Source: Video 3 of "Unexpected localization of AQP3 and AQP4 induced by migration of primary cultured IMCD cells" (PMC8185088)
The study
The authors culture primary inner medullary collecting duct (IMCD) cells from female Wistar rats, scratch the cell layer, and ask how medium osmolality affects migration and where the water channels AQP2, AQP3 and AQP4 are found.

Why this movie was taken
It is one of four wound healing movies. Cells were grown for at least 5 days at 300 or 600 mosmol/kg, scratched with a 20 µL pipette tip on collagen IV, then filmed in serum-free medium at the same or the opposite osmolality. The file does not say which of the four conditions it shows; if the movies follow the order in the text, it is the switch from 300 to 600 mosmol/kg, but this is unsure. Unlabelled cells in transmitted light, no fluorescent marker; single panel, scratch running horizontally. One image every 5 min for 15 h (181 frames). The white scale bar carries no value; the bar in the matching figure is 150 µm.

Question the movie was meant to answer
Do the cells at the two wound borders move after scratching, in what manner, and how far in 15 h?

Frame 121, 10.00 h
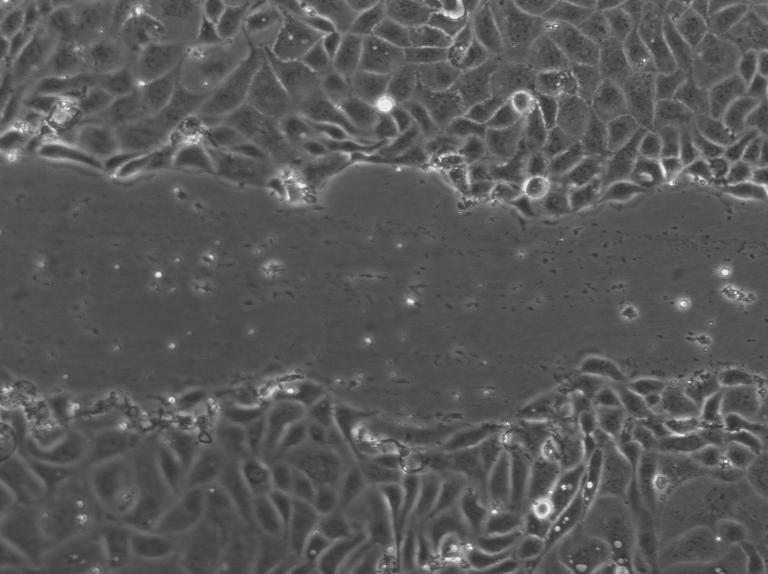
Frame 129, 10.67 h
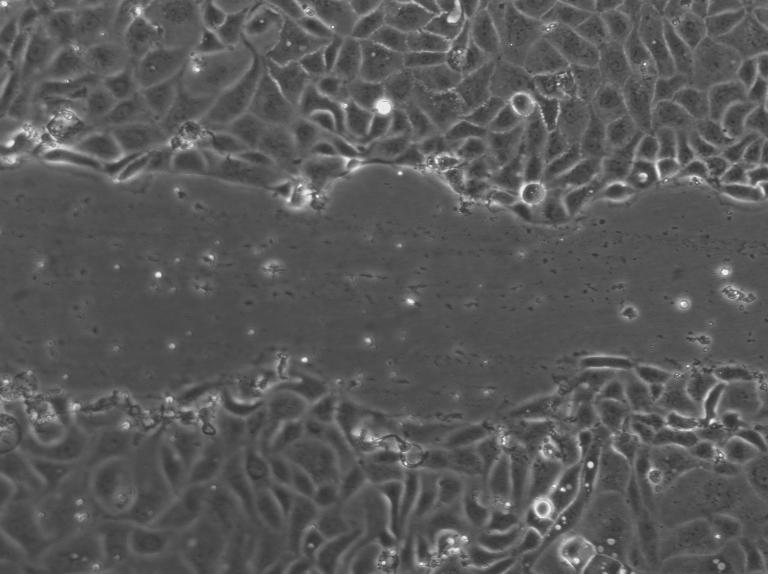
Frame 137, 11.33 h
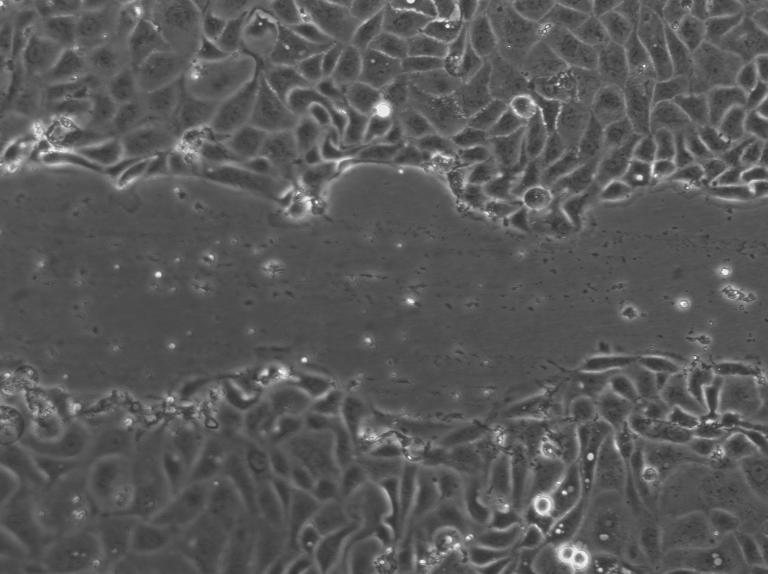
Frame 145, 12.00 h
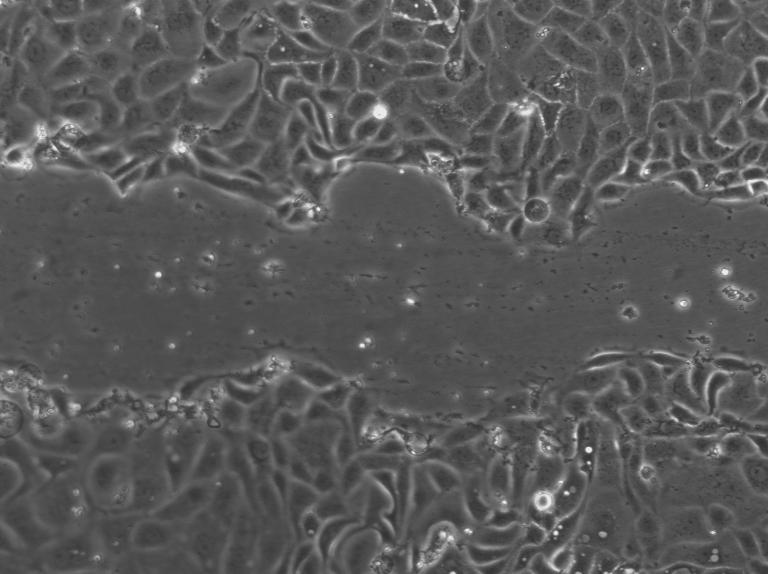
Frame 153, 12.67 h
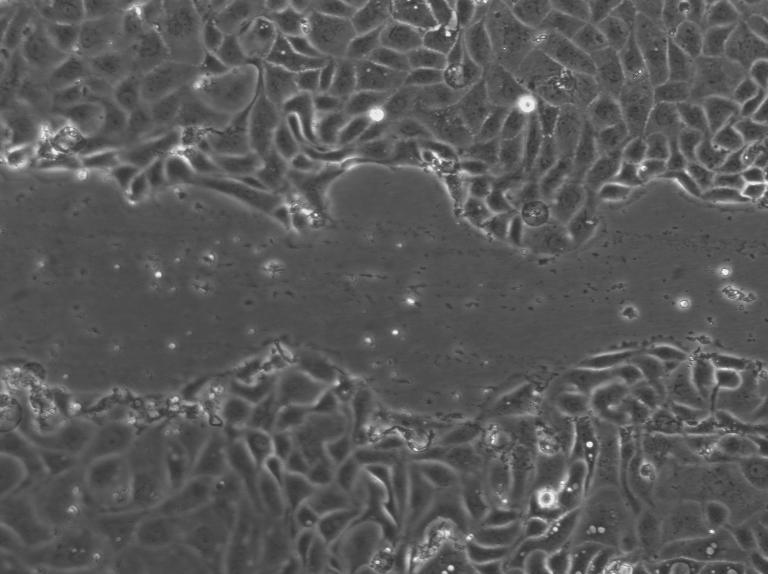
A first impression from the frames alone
A large smooth rounded domain appears beside a pinched, stalk-like cell junction. Seen: from about 9.8-11 h a smooth, low-detail area with a bright curved rim becomes obvious, roughly 100 µm across (if the bar is 150 µm), much larger than neighbours, and it persists. Beside it, neighbours taper into a dark narrow neck visible in some form from about 7 h. The notes do not describe it. Established: transporting renal epithelia can form fluid-filled domes. Inference: it may be a giant spread or polyploid cell, a local dome lifted by fluid transport, or a cell sliding under its neighbours. The neck suggests strong local tension.

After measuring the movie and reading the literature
Smooth round patch is probably one large cell
The smooth rounded patch behind the wound edge is most likely one large flat cell that is carried in from outside the view and loses about a quarter of its area in the last five hours, and the dark "neck" beside it looks like the stretched rear end of a neighbouring cell; why it shrinks is not known.

Said first: height, DNA content and tension cannot be tested in this movie, and my first cause for the shrinkage, general crowding, failed its test.

The first reader saw a smooth rounded domain with a bright rim beside a dark neck. The structure is real, but it is one case, and its timing needs correction. It does not arise at about 10 h: the same body, with its own dark nuclear patch, comes in from the top of the field at 5-6 h and is followed to 15 h. If the bar is 150 µm, it covers about 7,400 µm2 at 9.7 h, 1.5 to 2.3 times three measured neighbours. A fourth neighbour, also pale, reaches 7,150 µm2, so it is large but not unique.

It is most likely one cell. A nucleus-like patch is inside it at 16 of 16 sampled times, occasionally looking double, and no border crosses it in 6 of 6 contrast-stretched frames. A bare bay is three times smoother, so it is not a hole. A dome, built of many stretched cells, is unlikely.

Between 9.7 and 15 h its area falls to 0.72, both by hand outline (0.58-0.89) and by optical flow, whose synthetic control was read correctly. The cause is open. Tissue behind moves faster than tissue in front in its column and the next, and the spindle neighbour and two boxes on its right also shrink. But the cells on its left keep their area, nuclear counts in the column show no trend, and 14 boxes across the sheet range from 0.60 to 1.38 with a median of 0.93. So local convergence on one side is possible, regional crowding is not shown, and lifting or active contraction remain.

The neck is continuous with the rear of one spindle-shaped neighbour and later curls round the domain, which fits a trailing tail better than a taut junction. Its early course is by eye only, because the ridge filter mostly missed it before frame 132.

The nucleus is less granular than most, at or below the 12th percentile in 5 of 7 frames, so the cell may be partly raised.

One similar pale cell is seen in Video 2, none in sampled frames of Videos 1 and 4; one more is in this movie's lower sheet. No link to osmolality can be drawn.

The paper's Figs 3, 4 and 9 and supplement legends report none of this. The nearest opened paper reviews local compression and extrusion. Interest is low.

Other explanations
(1) Fluid-filled multicellular dome. For: smooth inside, soft nucleus. Against: one nuclear patch, no inner borders, shrinks rather than swells; domes consist of many stretched cells (PMC10690596). No height test. Probability 0.05.
(2) A cell partly lifted, sliding over neighbours or starting to be extruded. For: contour along its lower edge at frames 135-155, low nuclear granularity, stronger rim late, shrinkage not shared by the cells on its left. Against: still wide and present at 15 h. Probability 0.14 as the main account; it can coexist with a large cell.
(3) Hole in the sheet. Against: moving nuclear patch, texture three times that of the bare bay. Probability 0.01.
(4) Polyploid or binucleate cell: two dark patches in some frames; not testable without a DNA stain.
(5) Neck as a junction under strong tension: it lengthens, but also bends and curls. Tension not measured. Probability 0.2.
(6) Active contraction of the cell, independent of its surroundings: fits the unchanged cells on its left; not testable here.

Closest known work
Nearest opened: PMC11378474 (review): compressive stress can build up locally in migrating epithelial sheets and lead to jamming or live-cell extrusion. Same: a front slower than the tissue behind. Differs: no stress or extrusion shown here, and regional crowding was not confirmed.
PMC10690596 (opened): MDCK domes, many stretched cells over fluid. Differs: here one shrinking cell.
PMC12185762 (opened): crowded Xenopus epithelial cells lose about 10% of apical area by macropinocytosis. Same: area loss. Differs: organism; no vesicles or crowding shown here.
PMC6110746 and PMC7860123: abstracts only (follower-cell stresses; wound-induced polyploidy in flies).
Left as new: only one described example of a large follower cell shrinking in a primary IMCD wound. That cultures hold some large flat cells and that migrating cells leave tails is established general knowledge, not a search result.

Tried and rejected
Dome, bare hole and drift artefact judged unlikely. General crowding as the cause of shrinkage: tested and not supported (nuclear counts flat, left neighbours unchanged; tracks). First flow speeds were doubled by a time-step mistake and are replaced by a check. Early neck length could not be measured. "Appears at 9.8 h" and "a giant unlike its neighbours" are rejected.

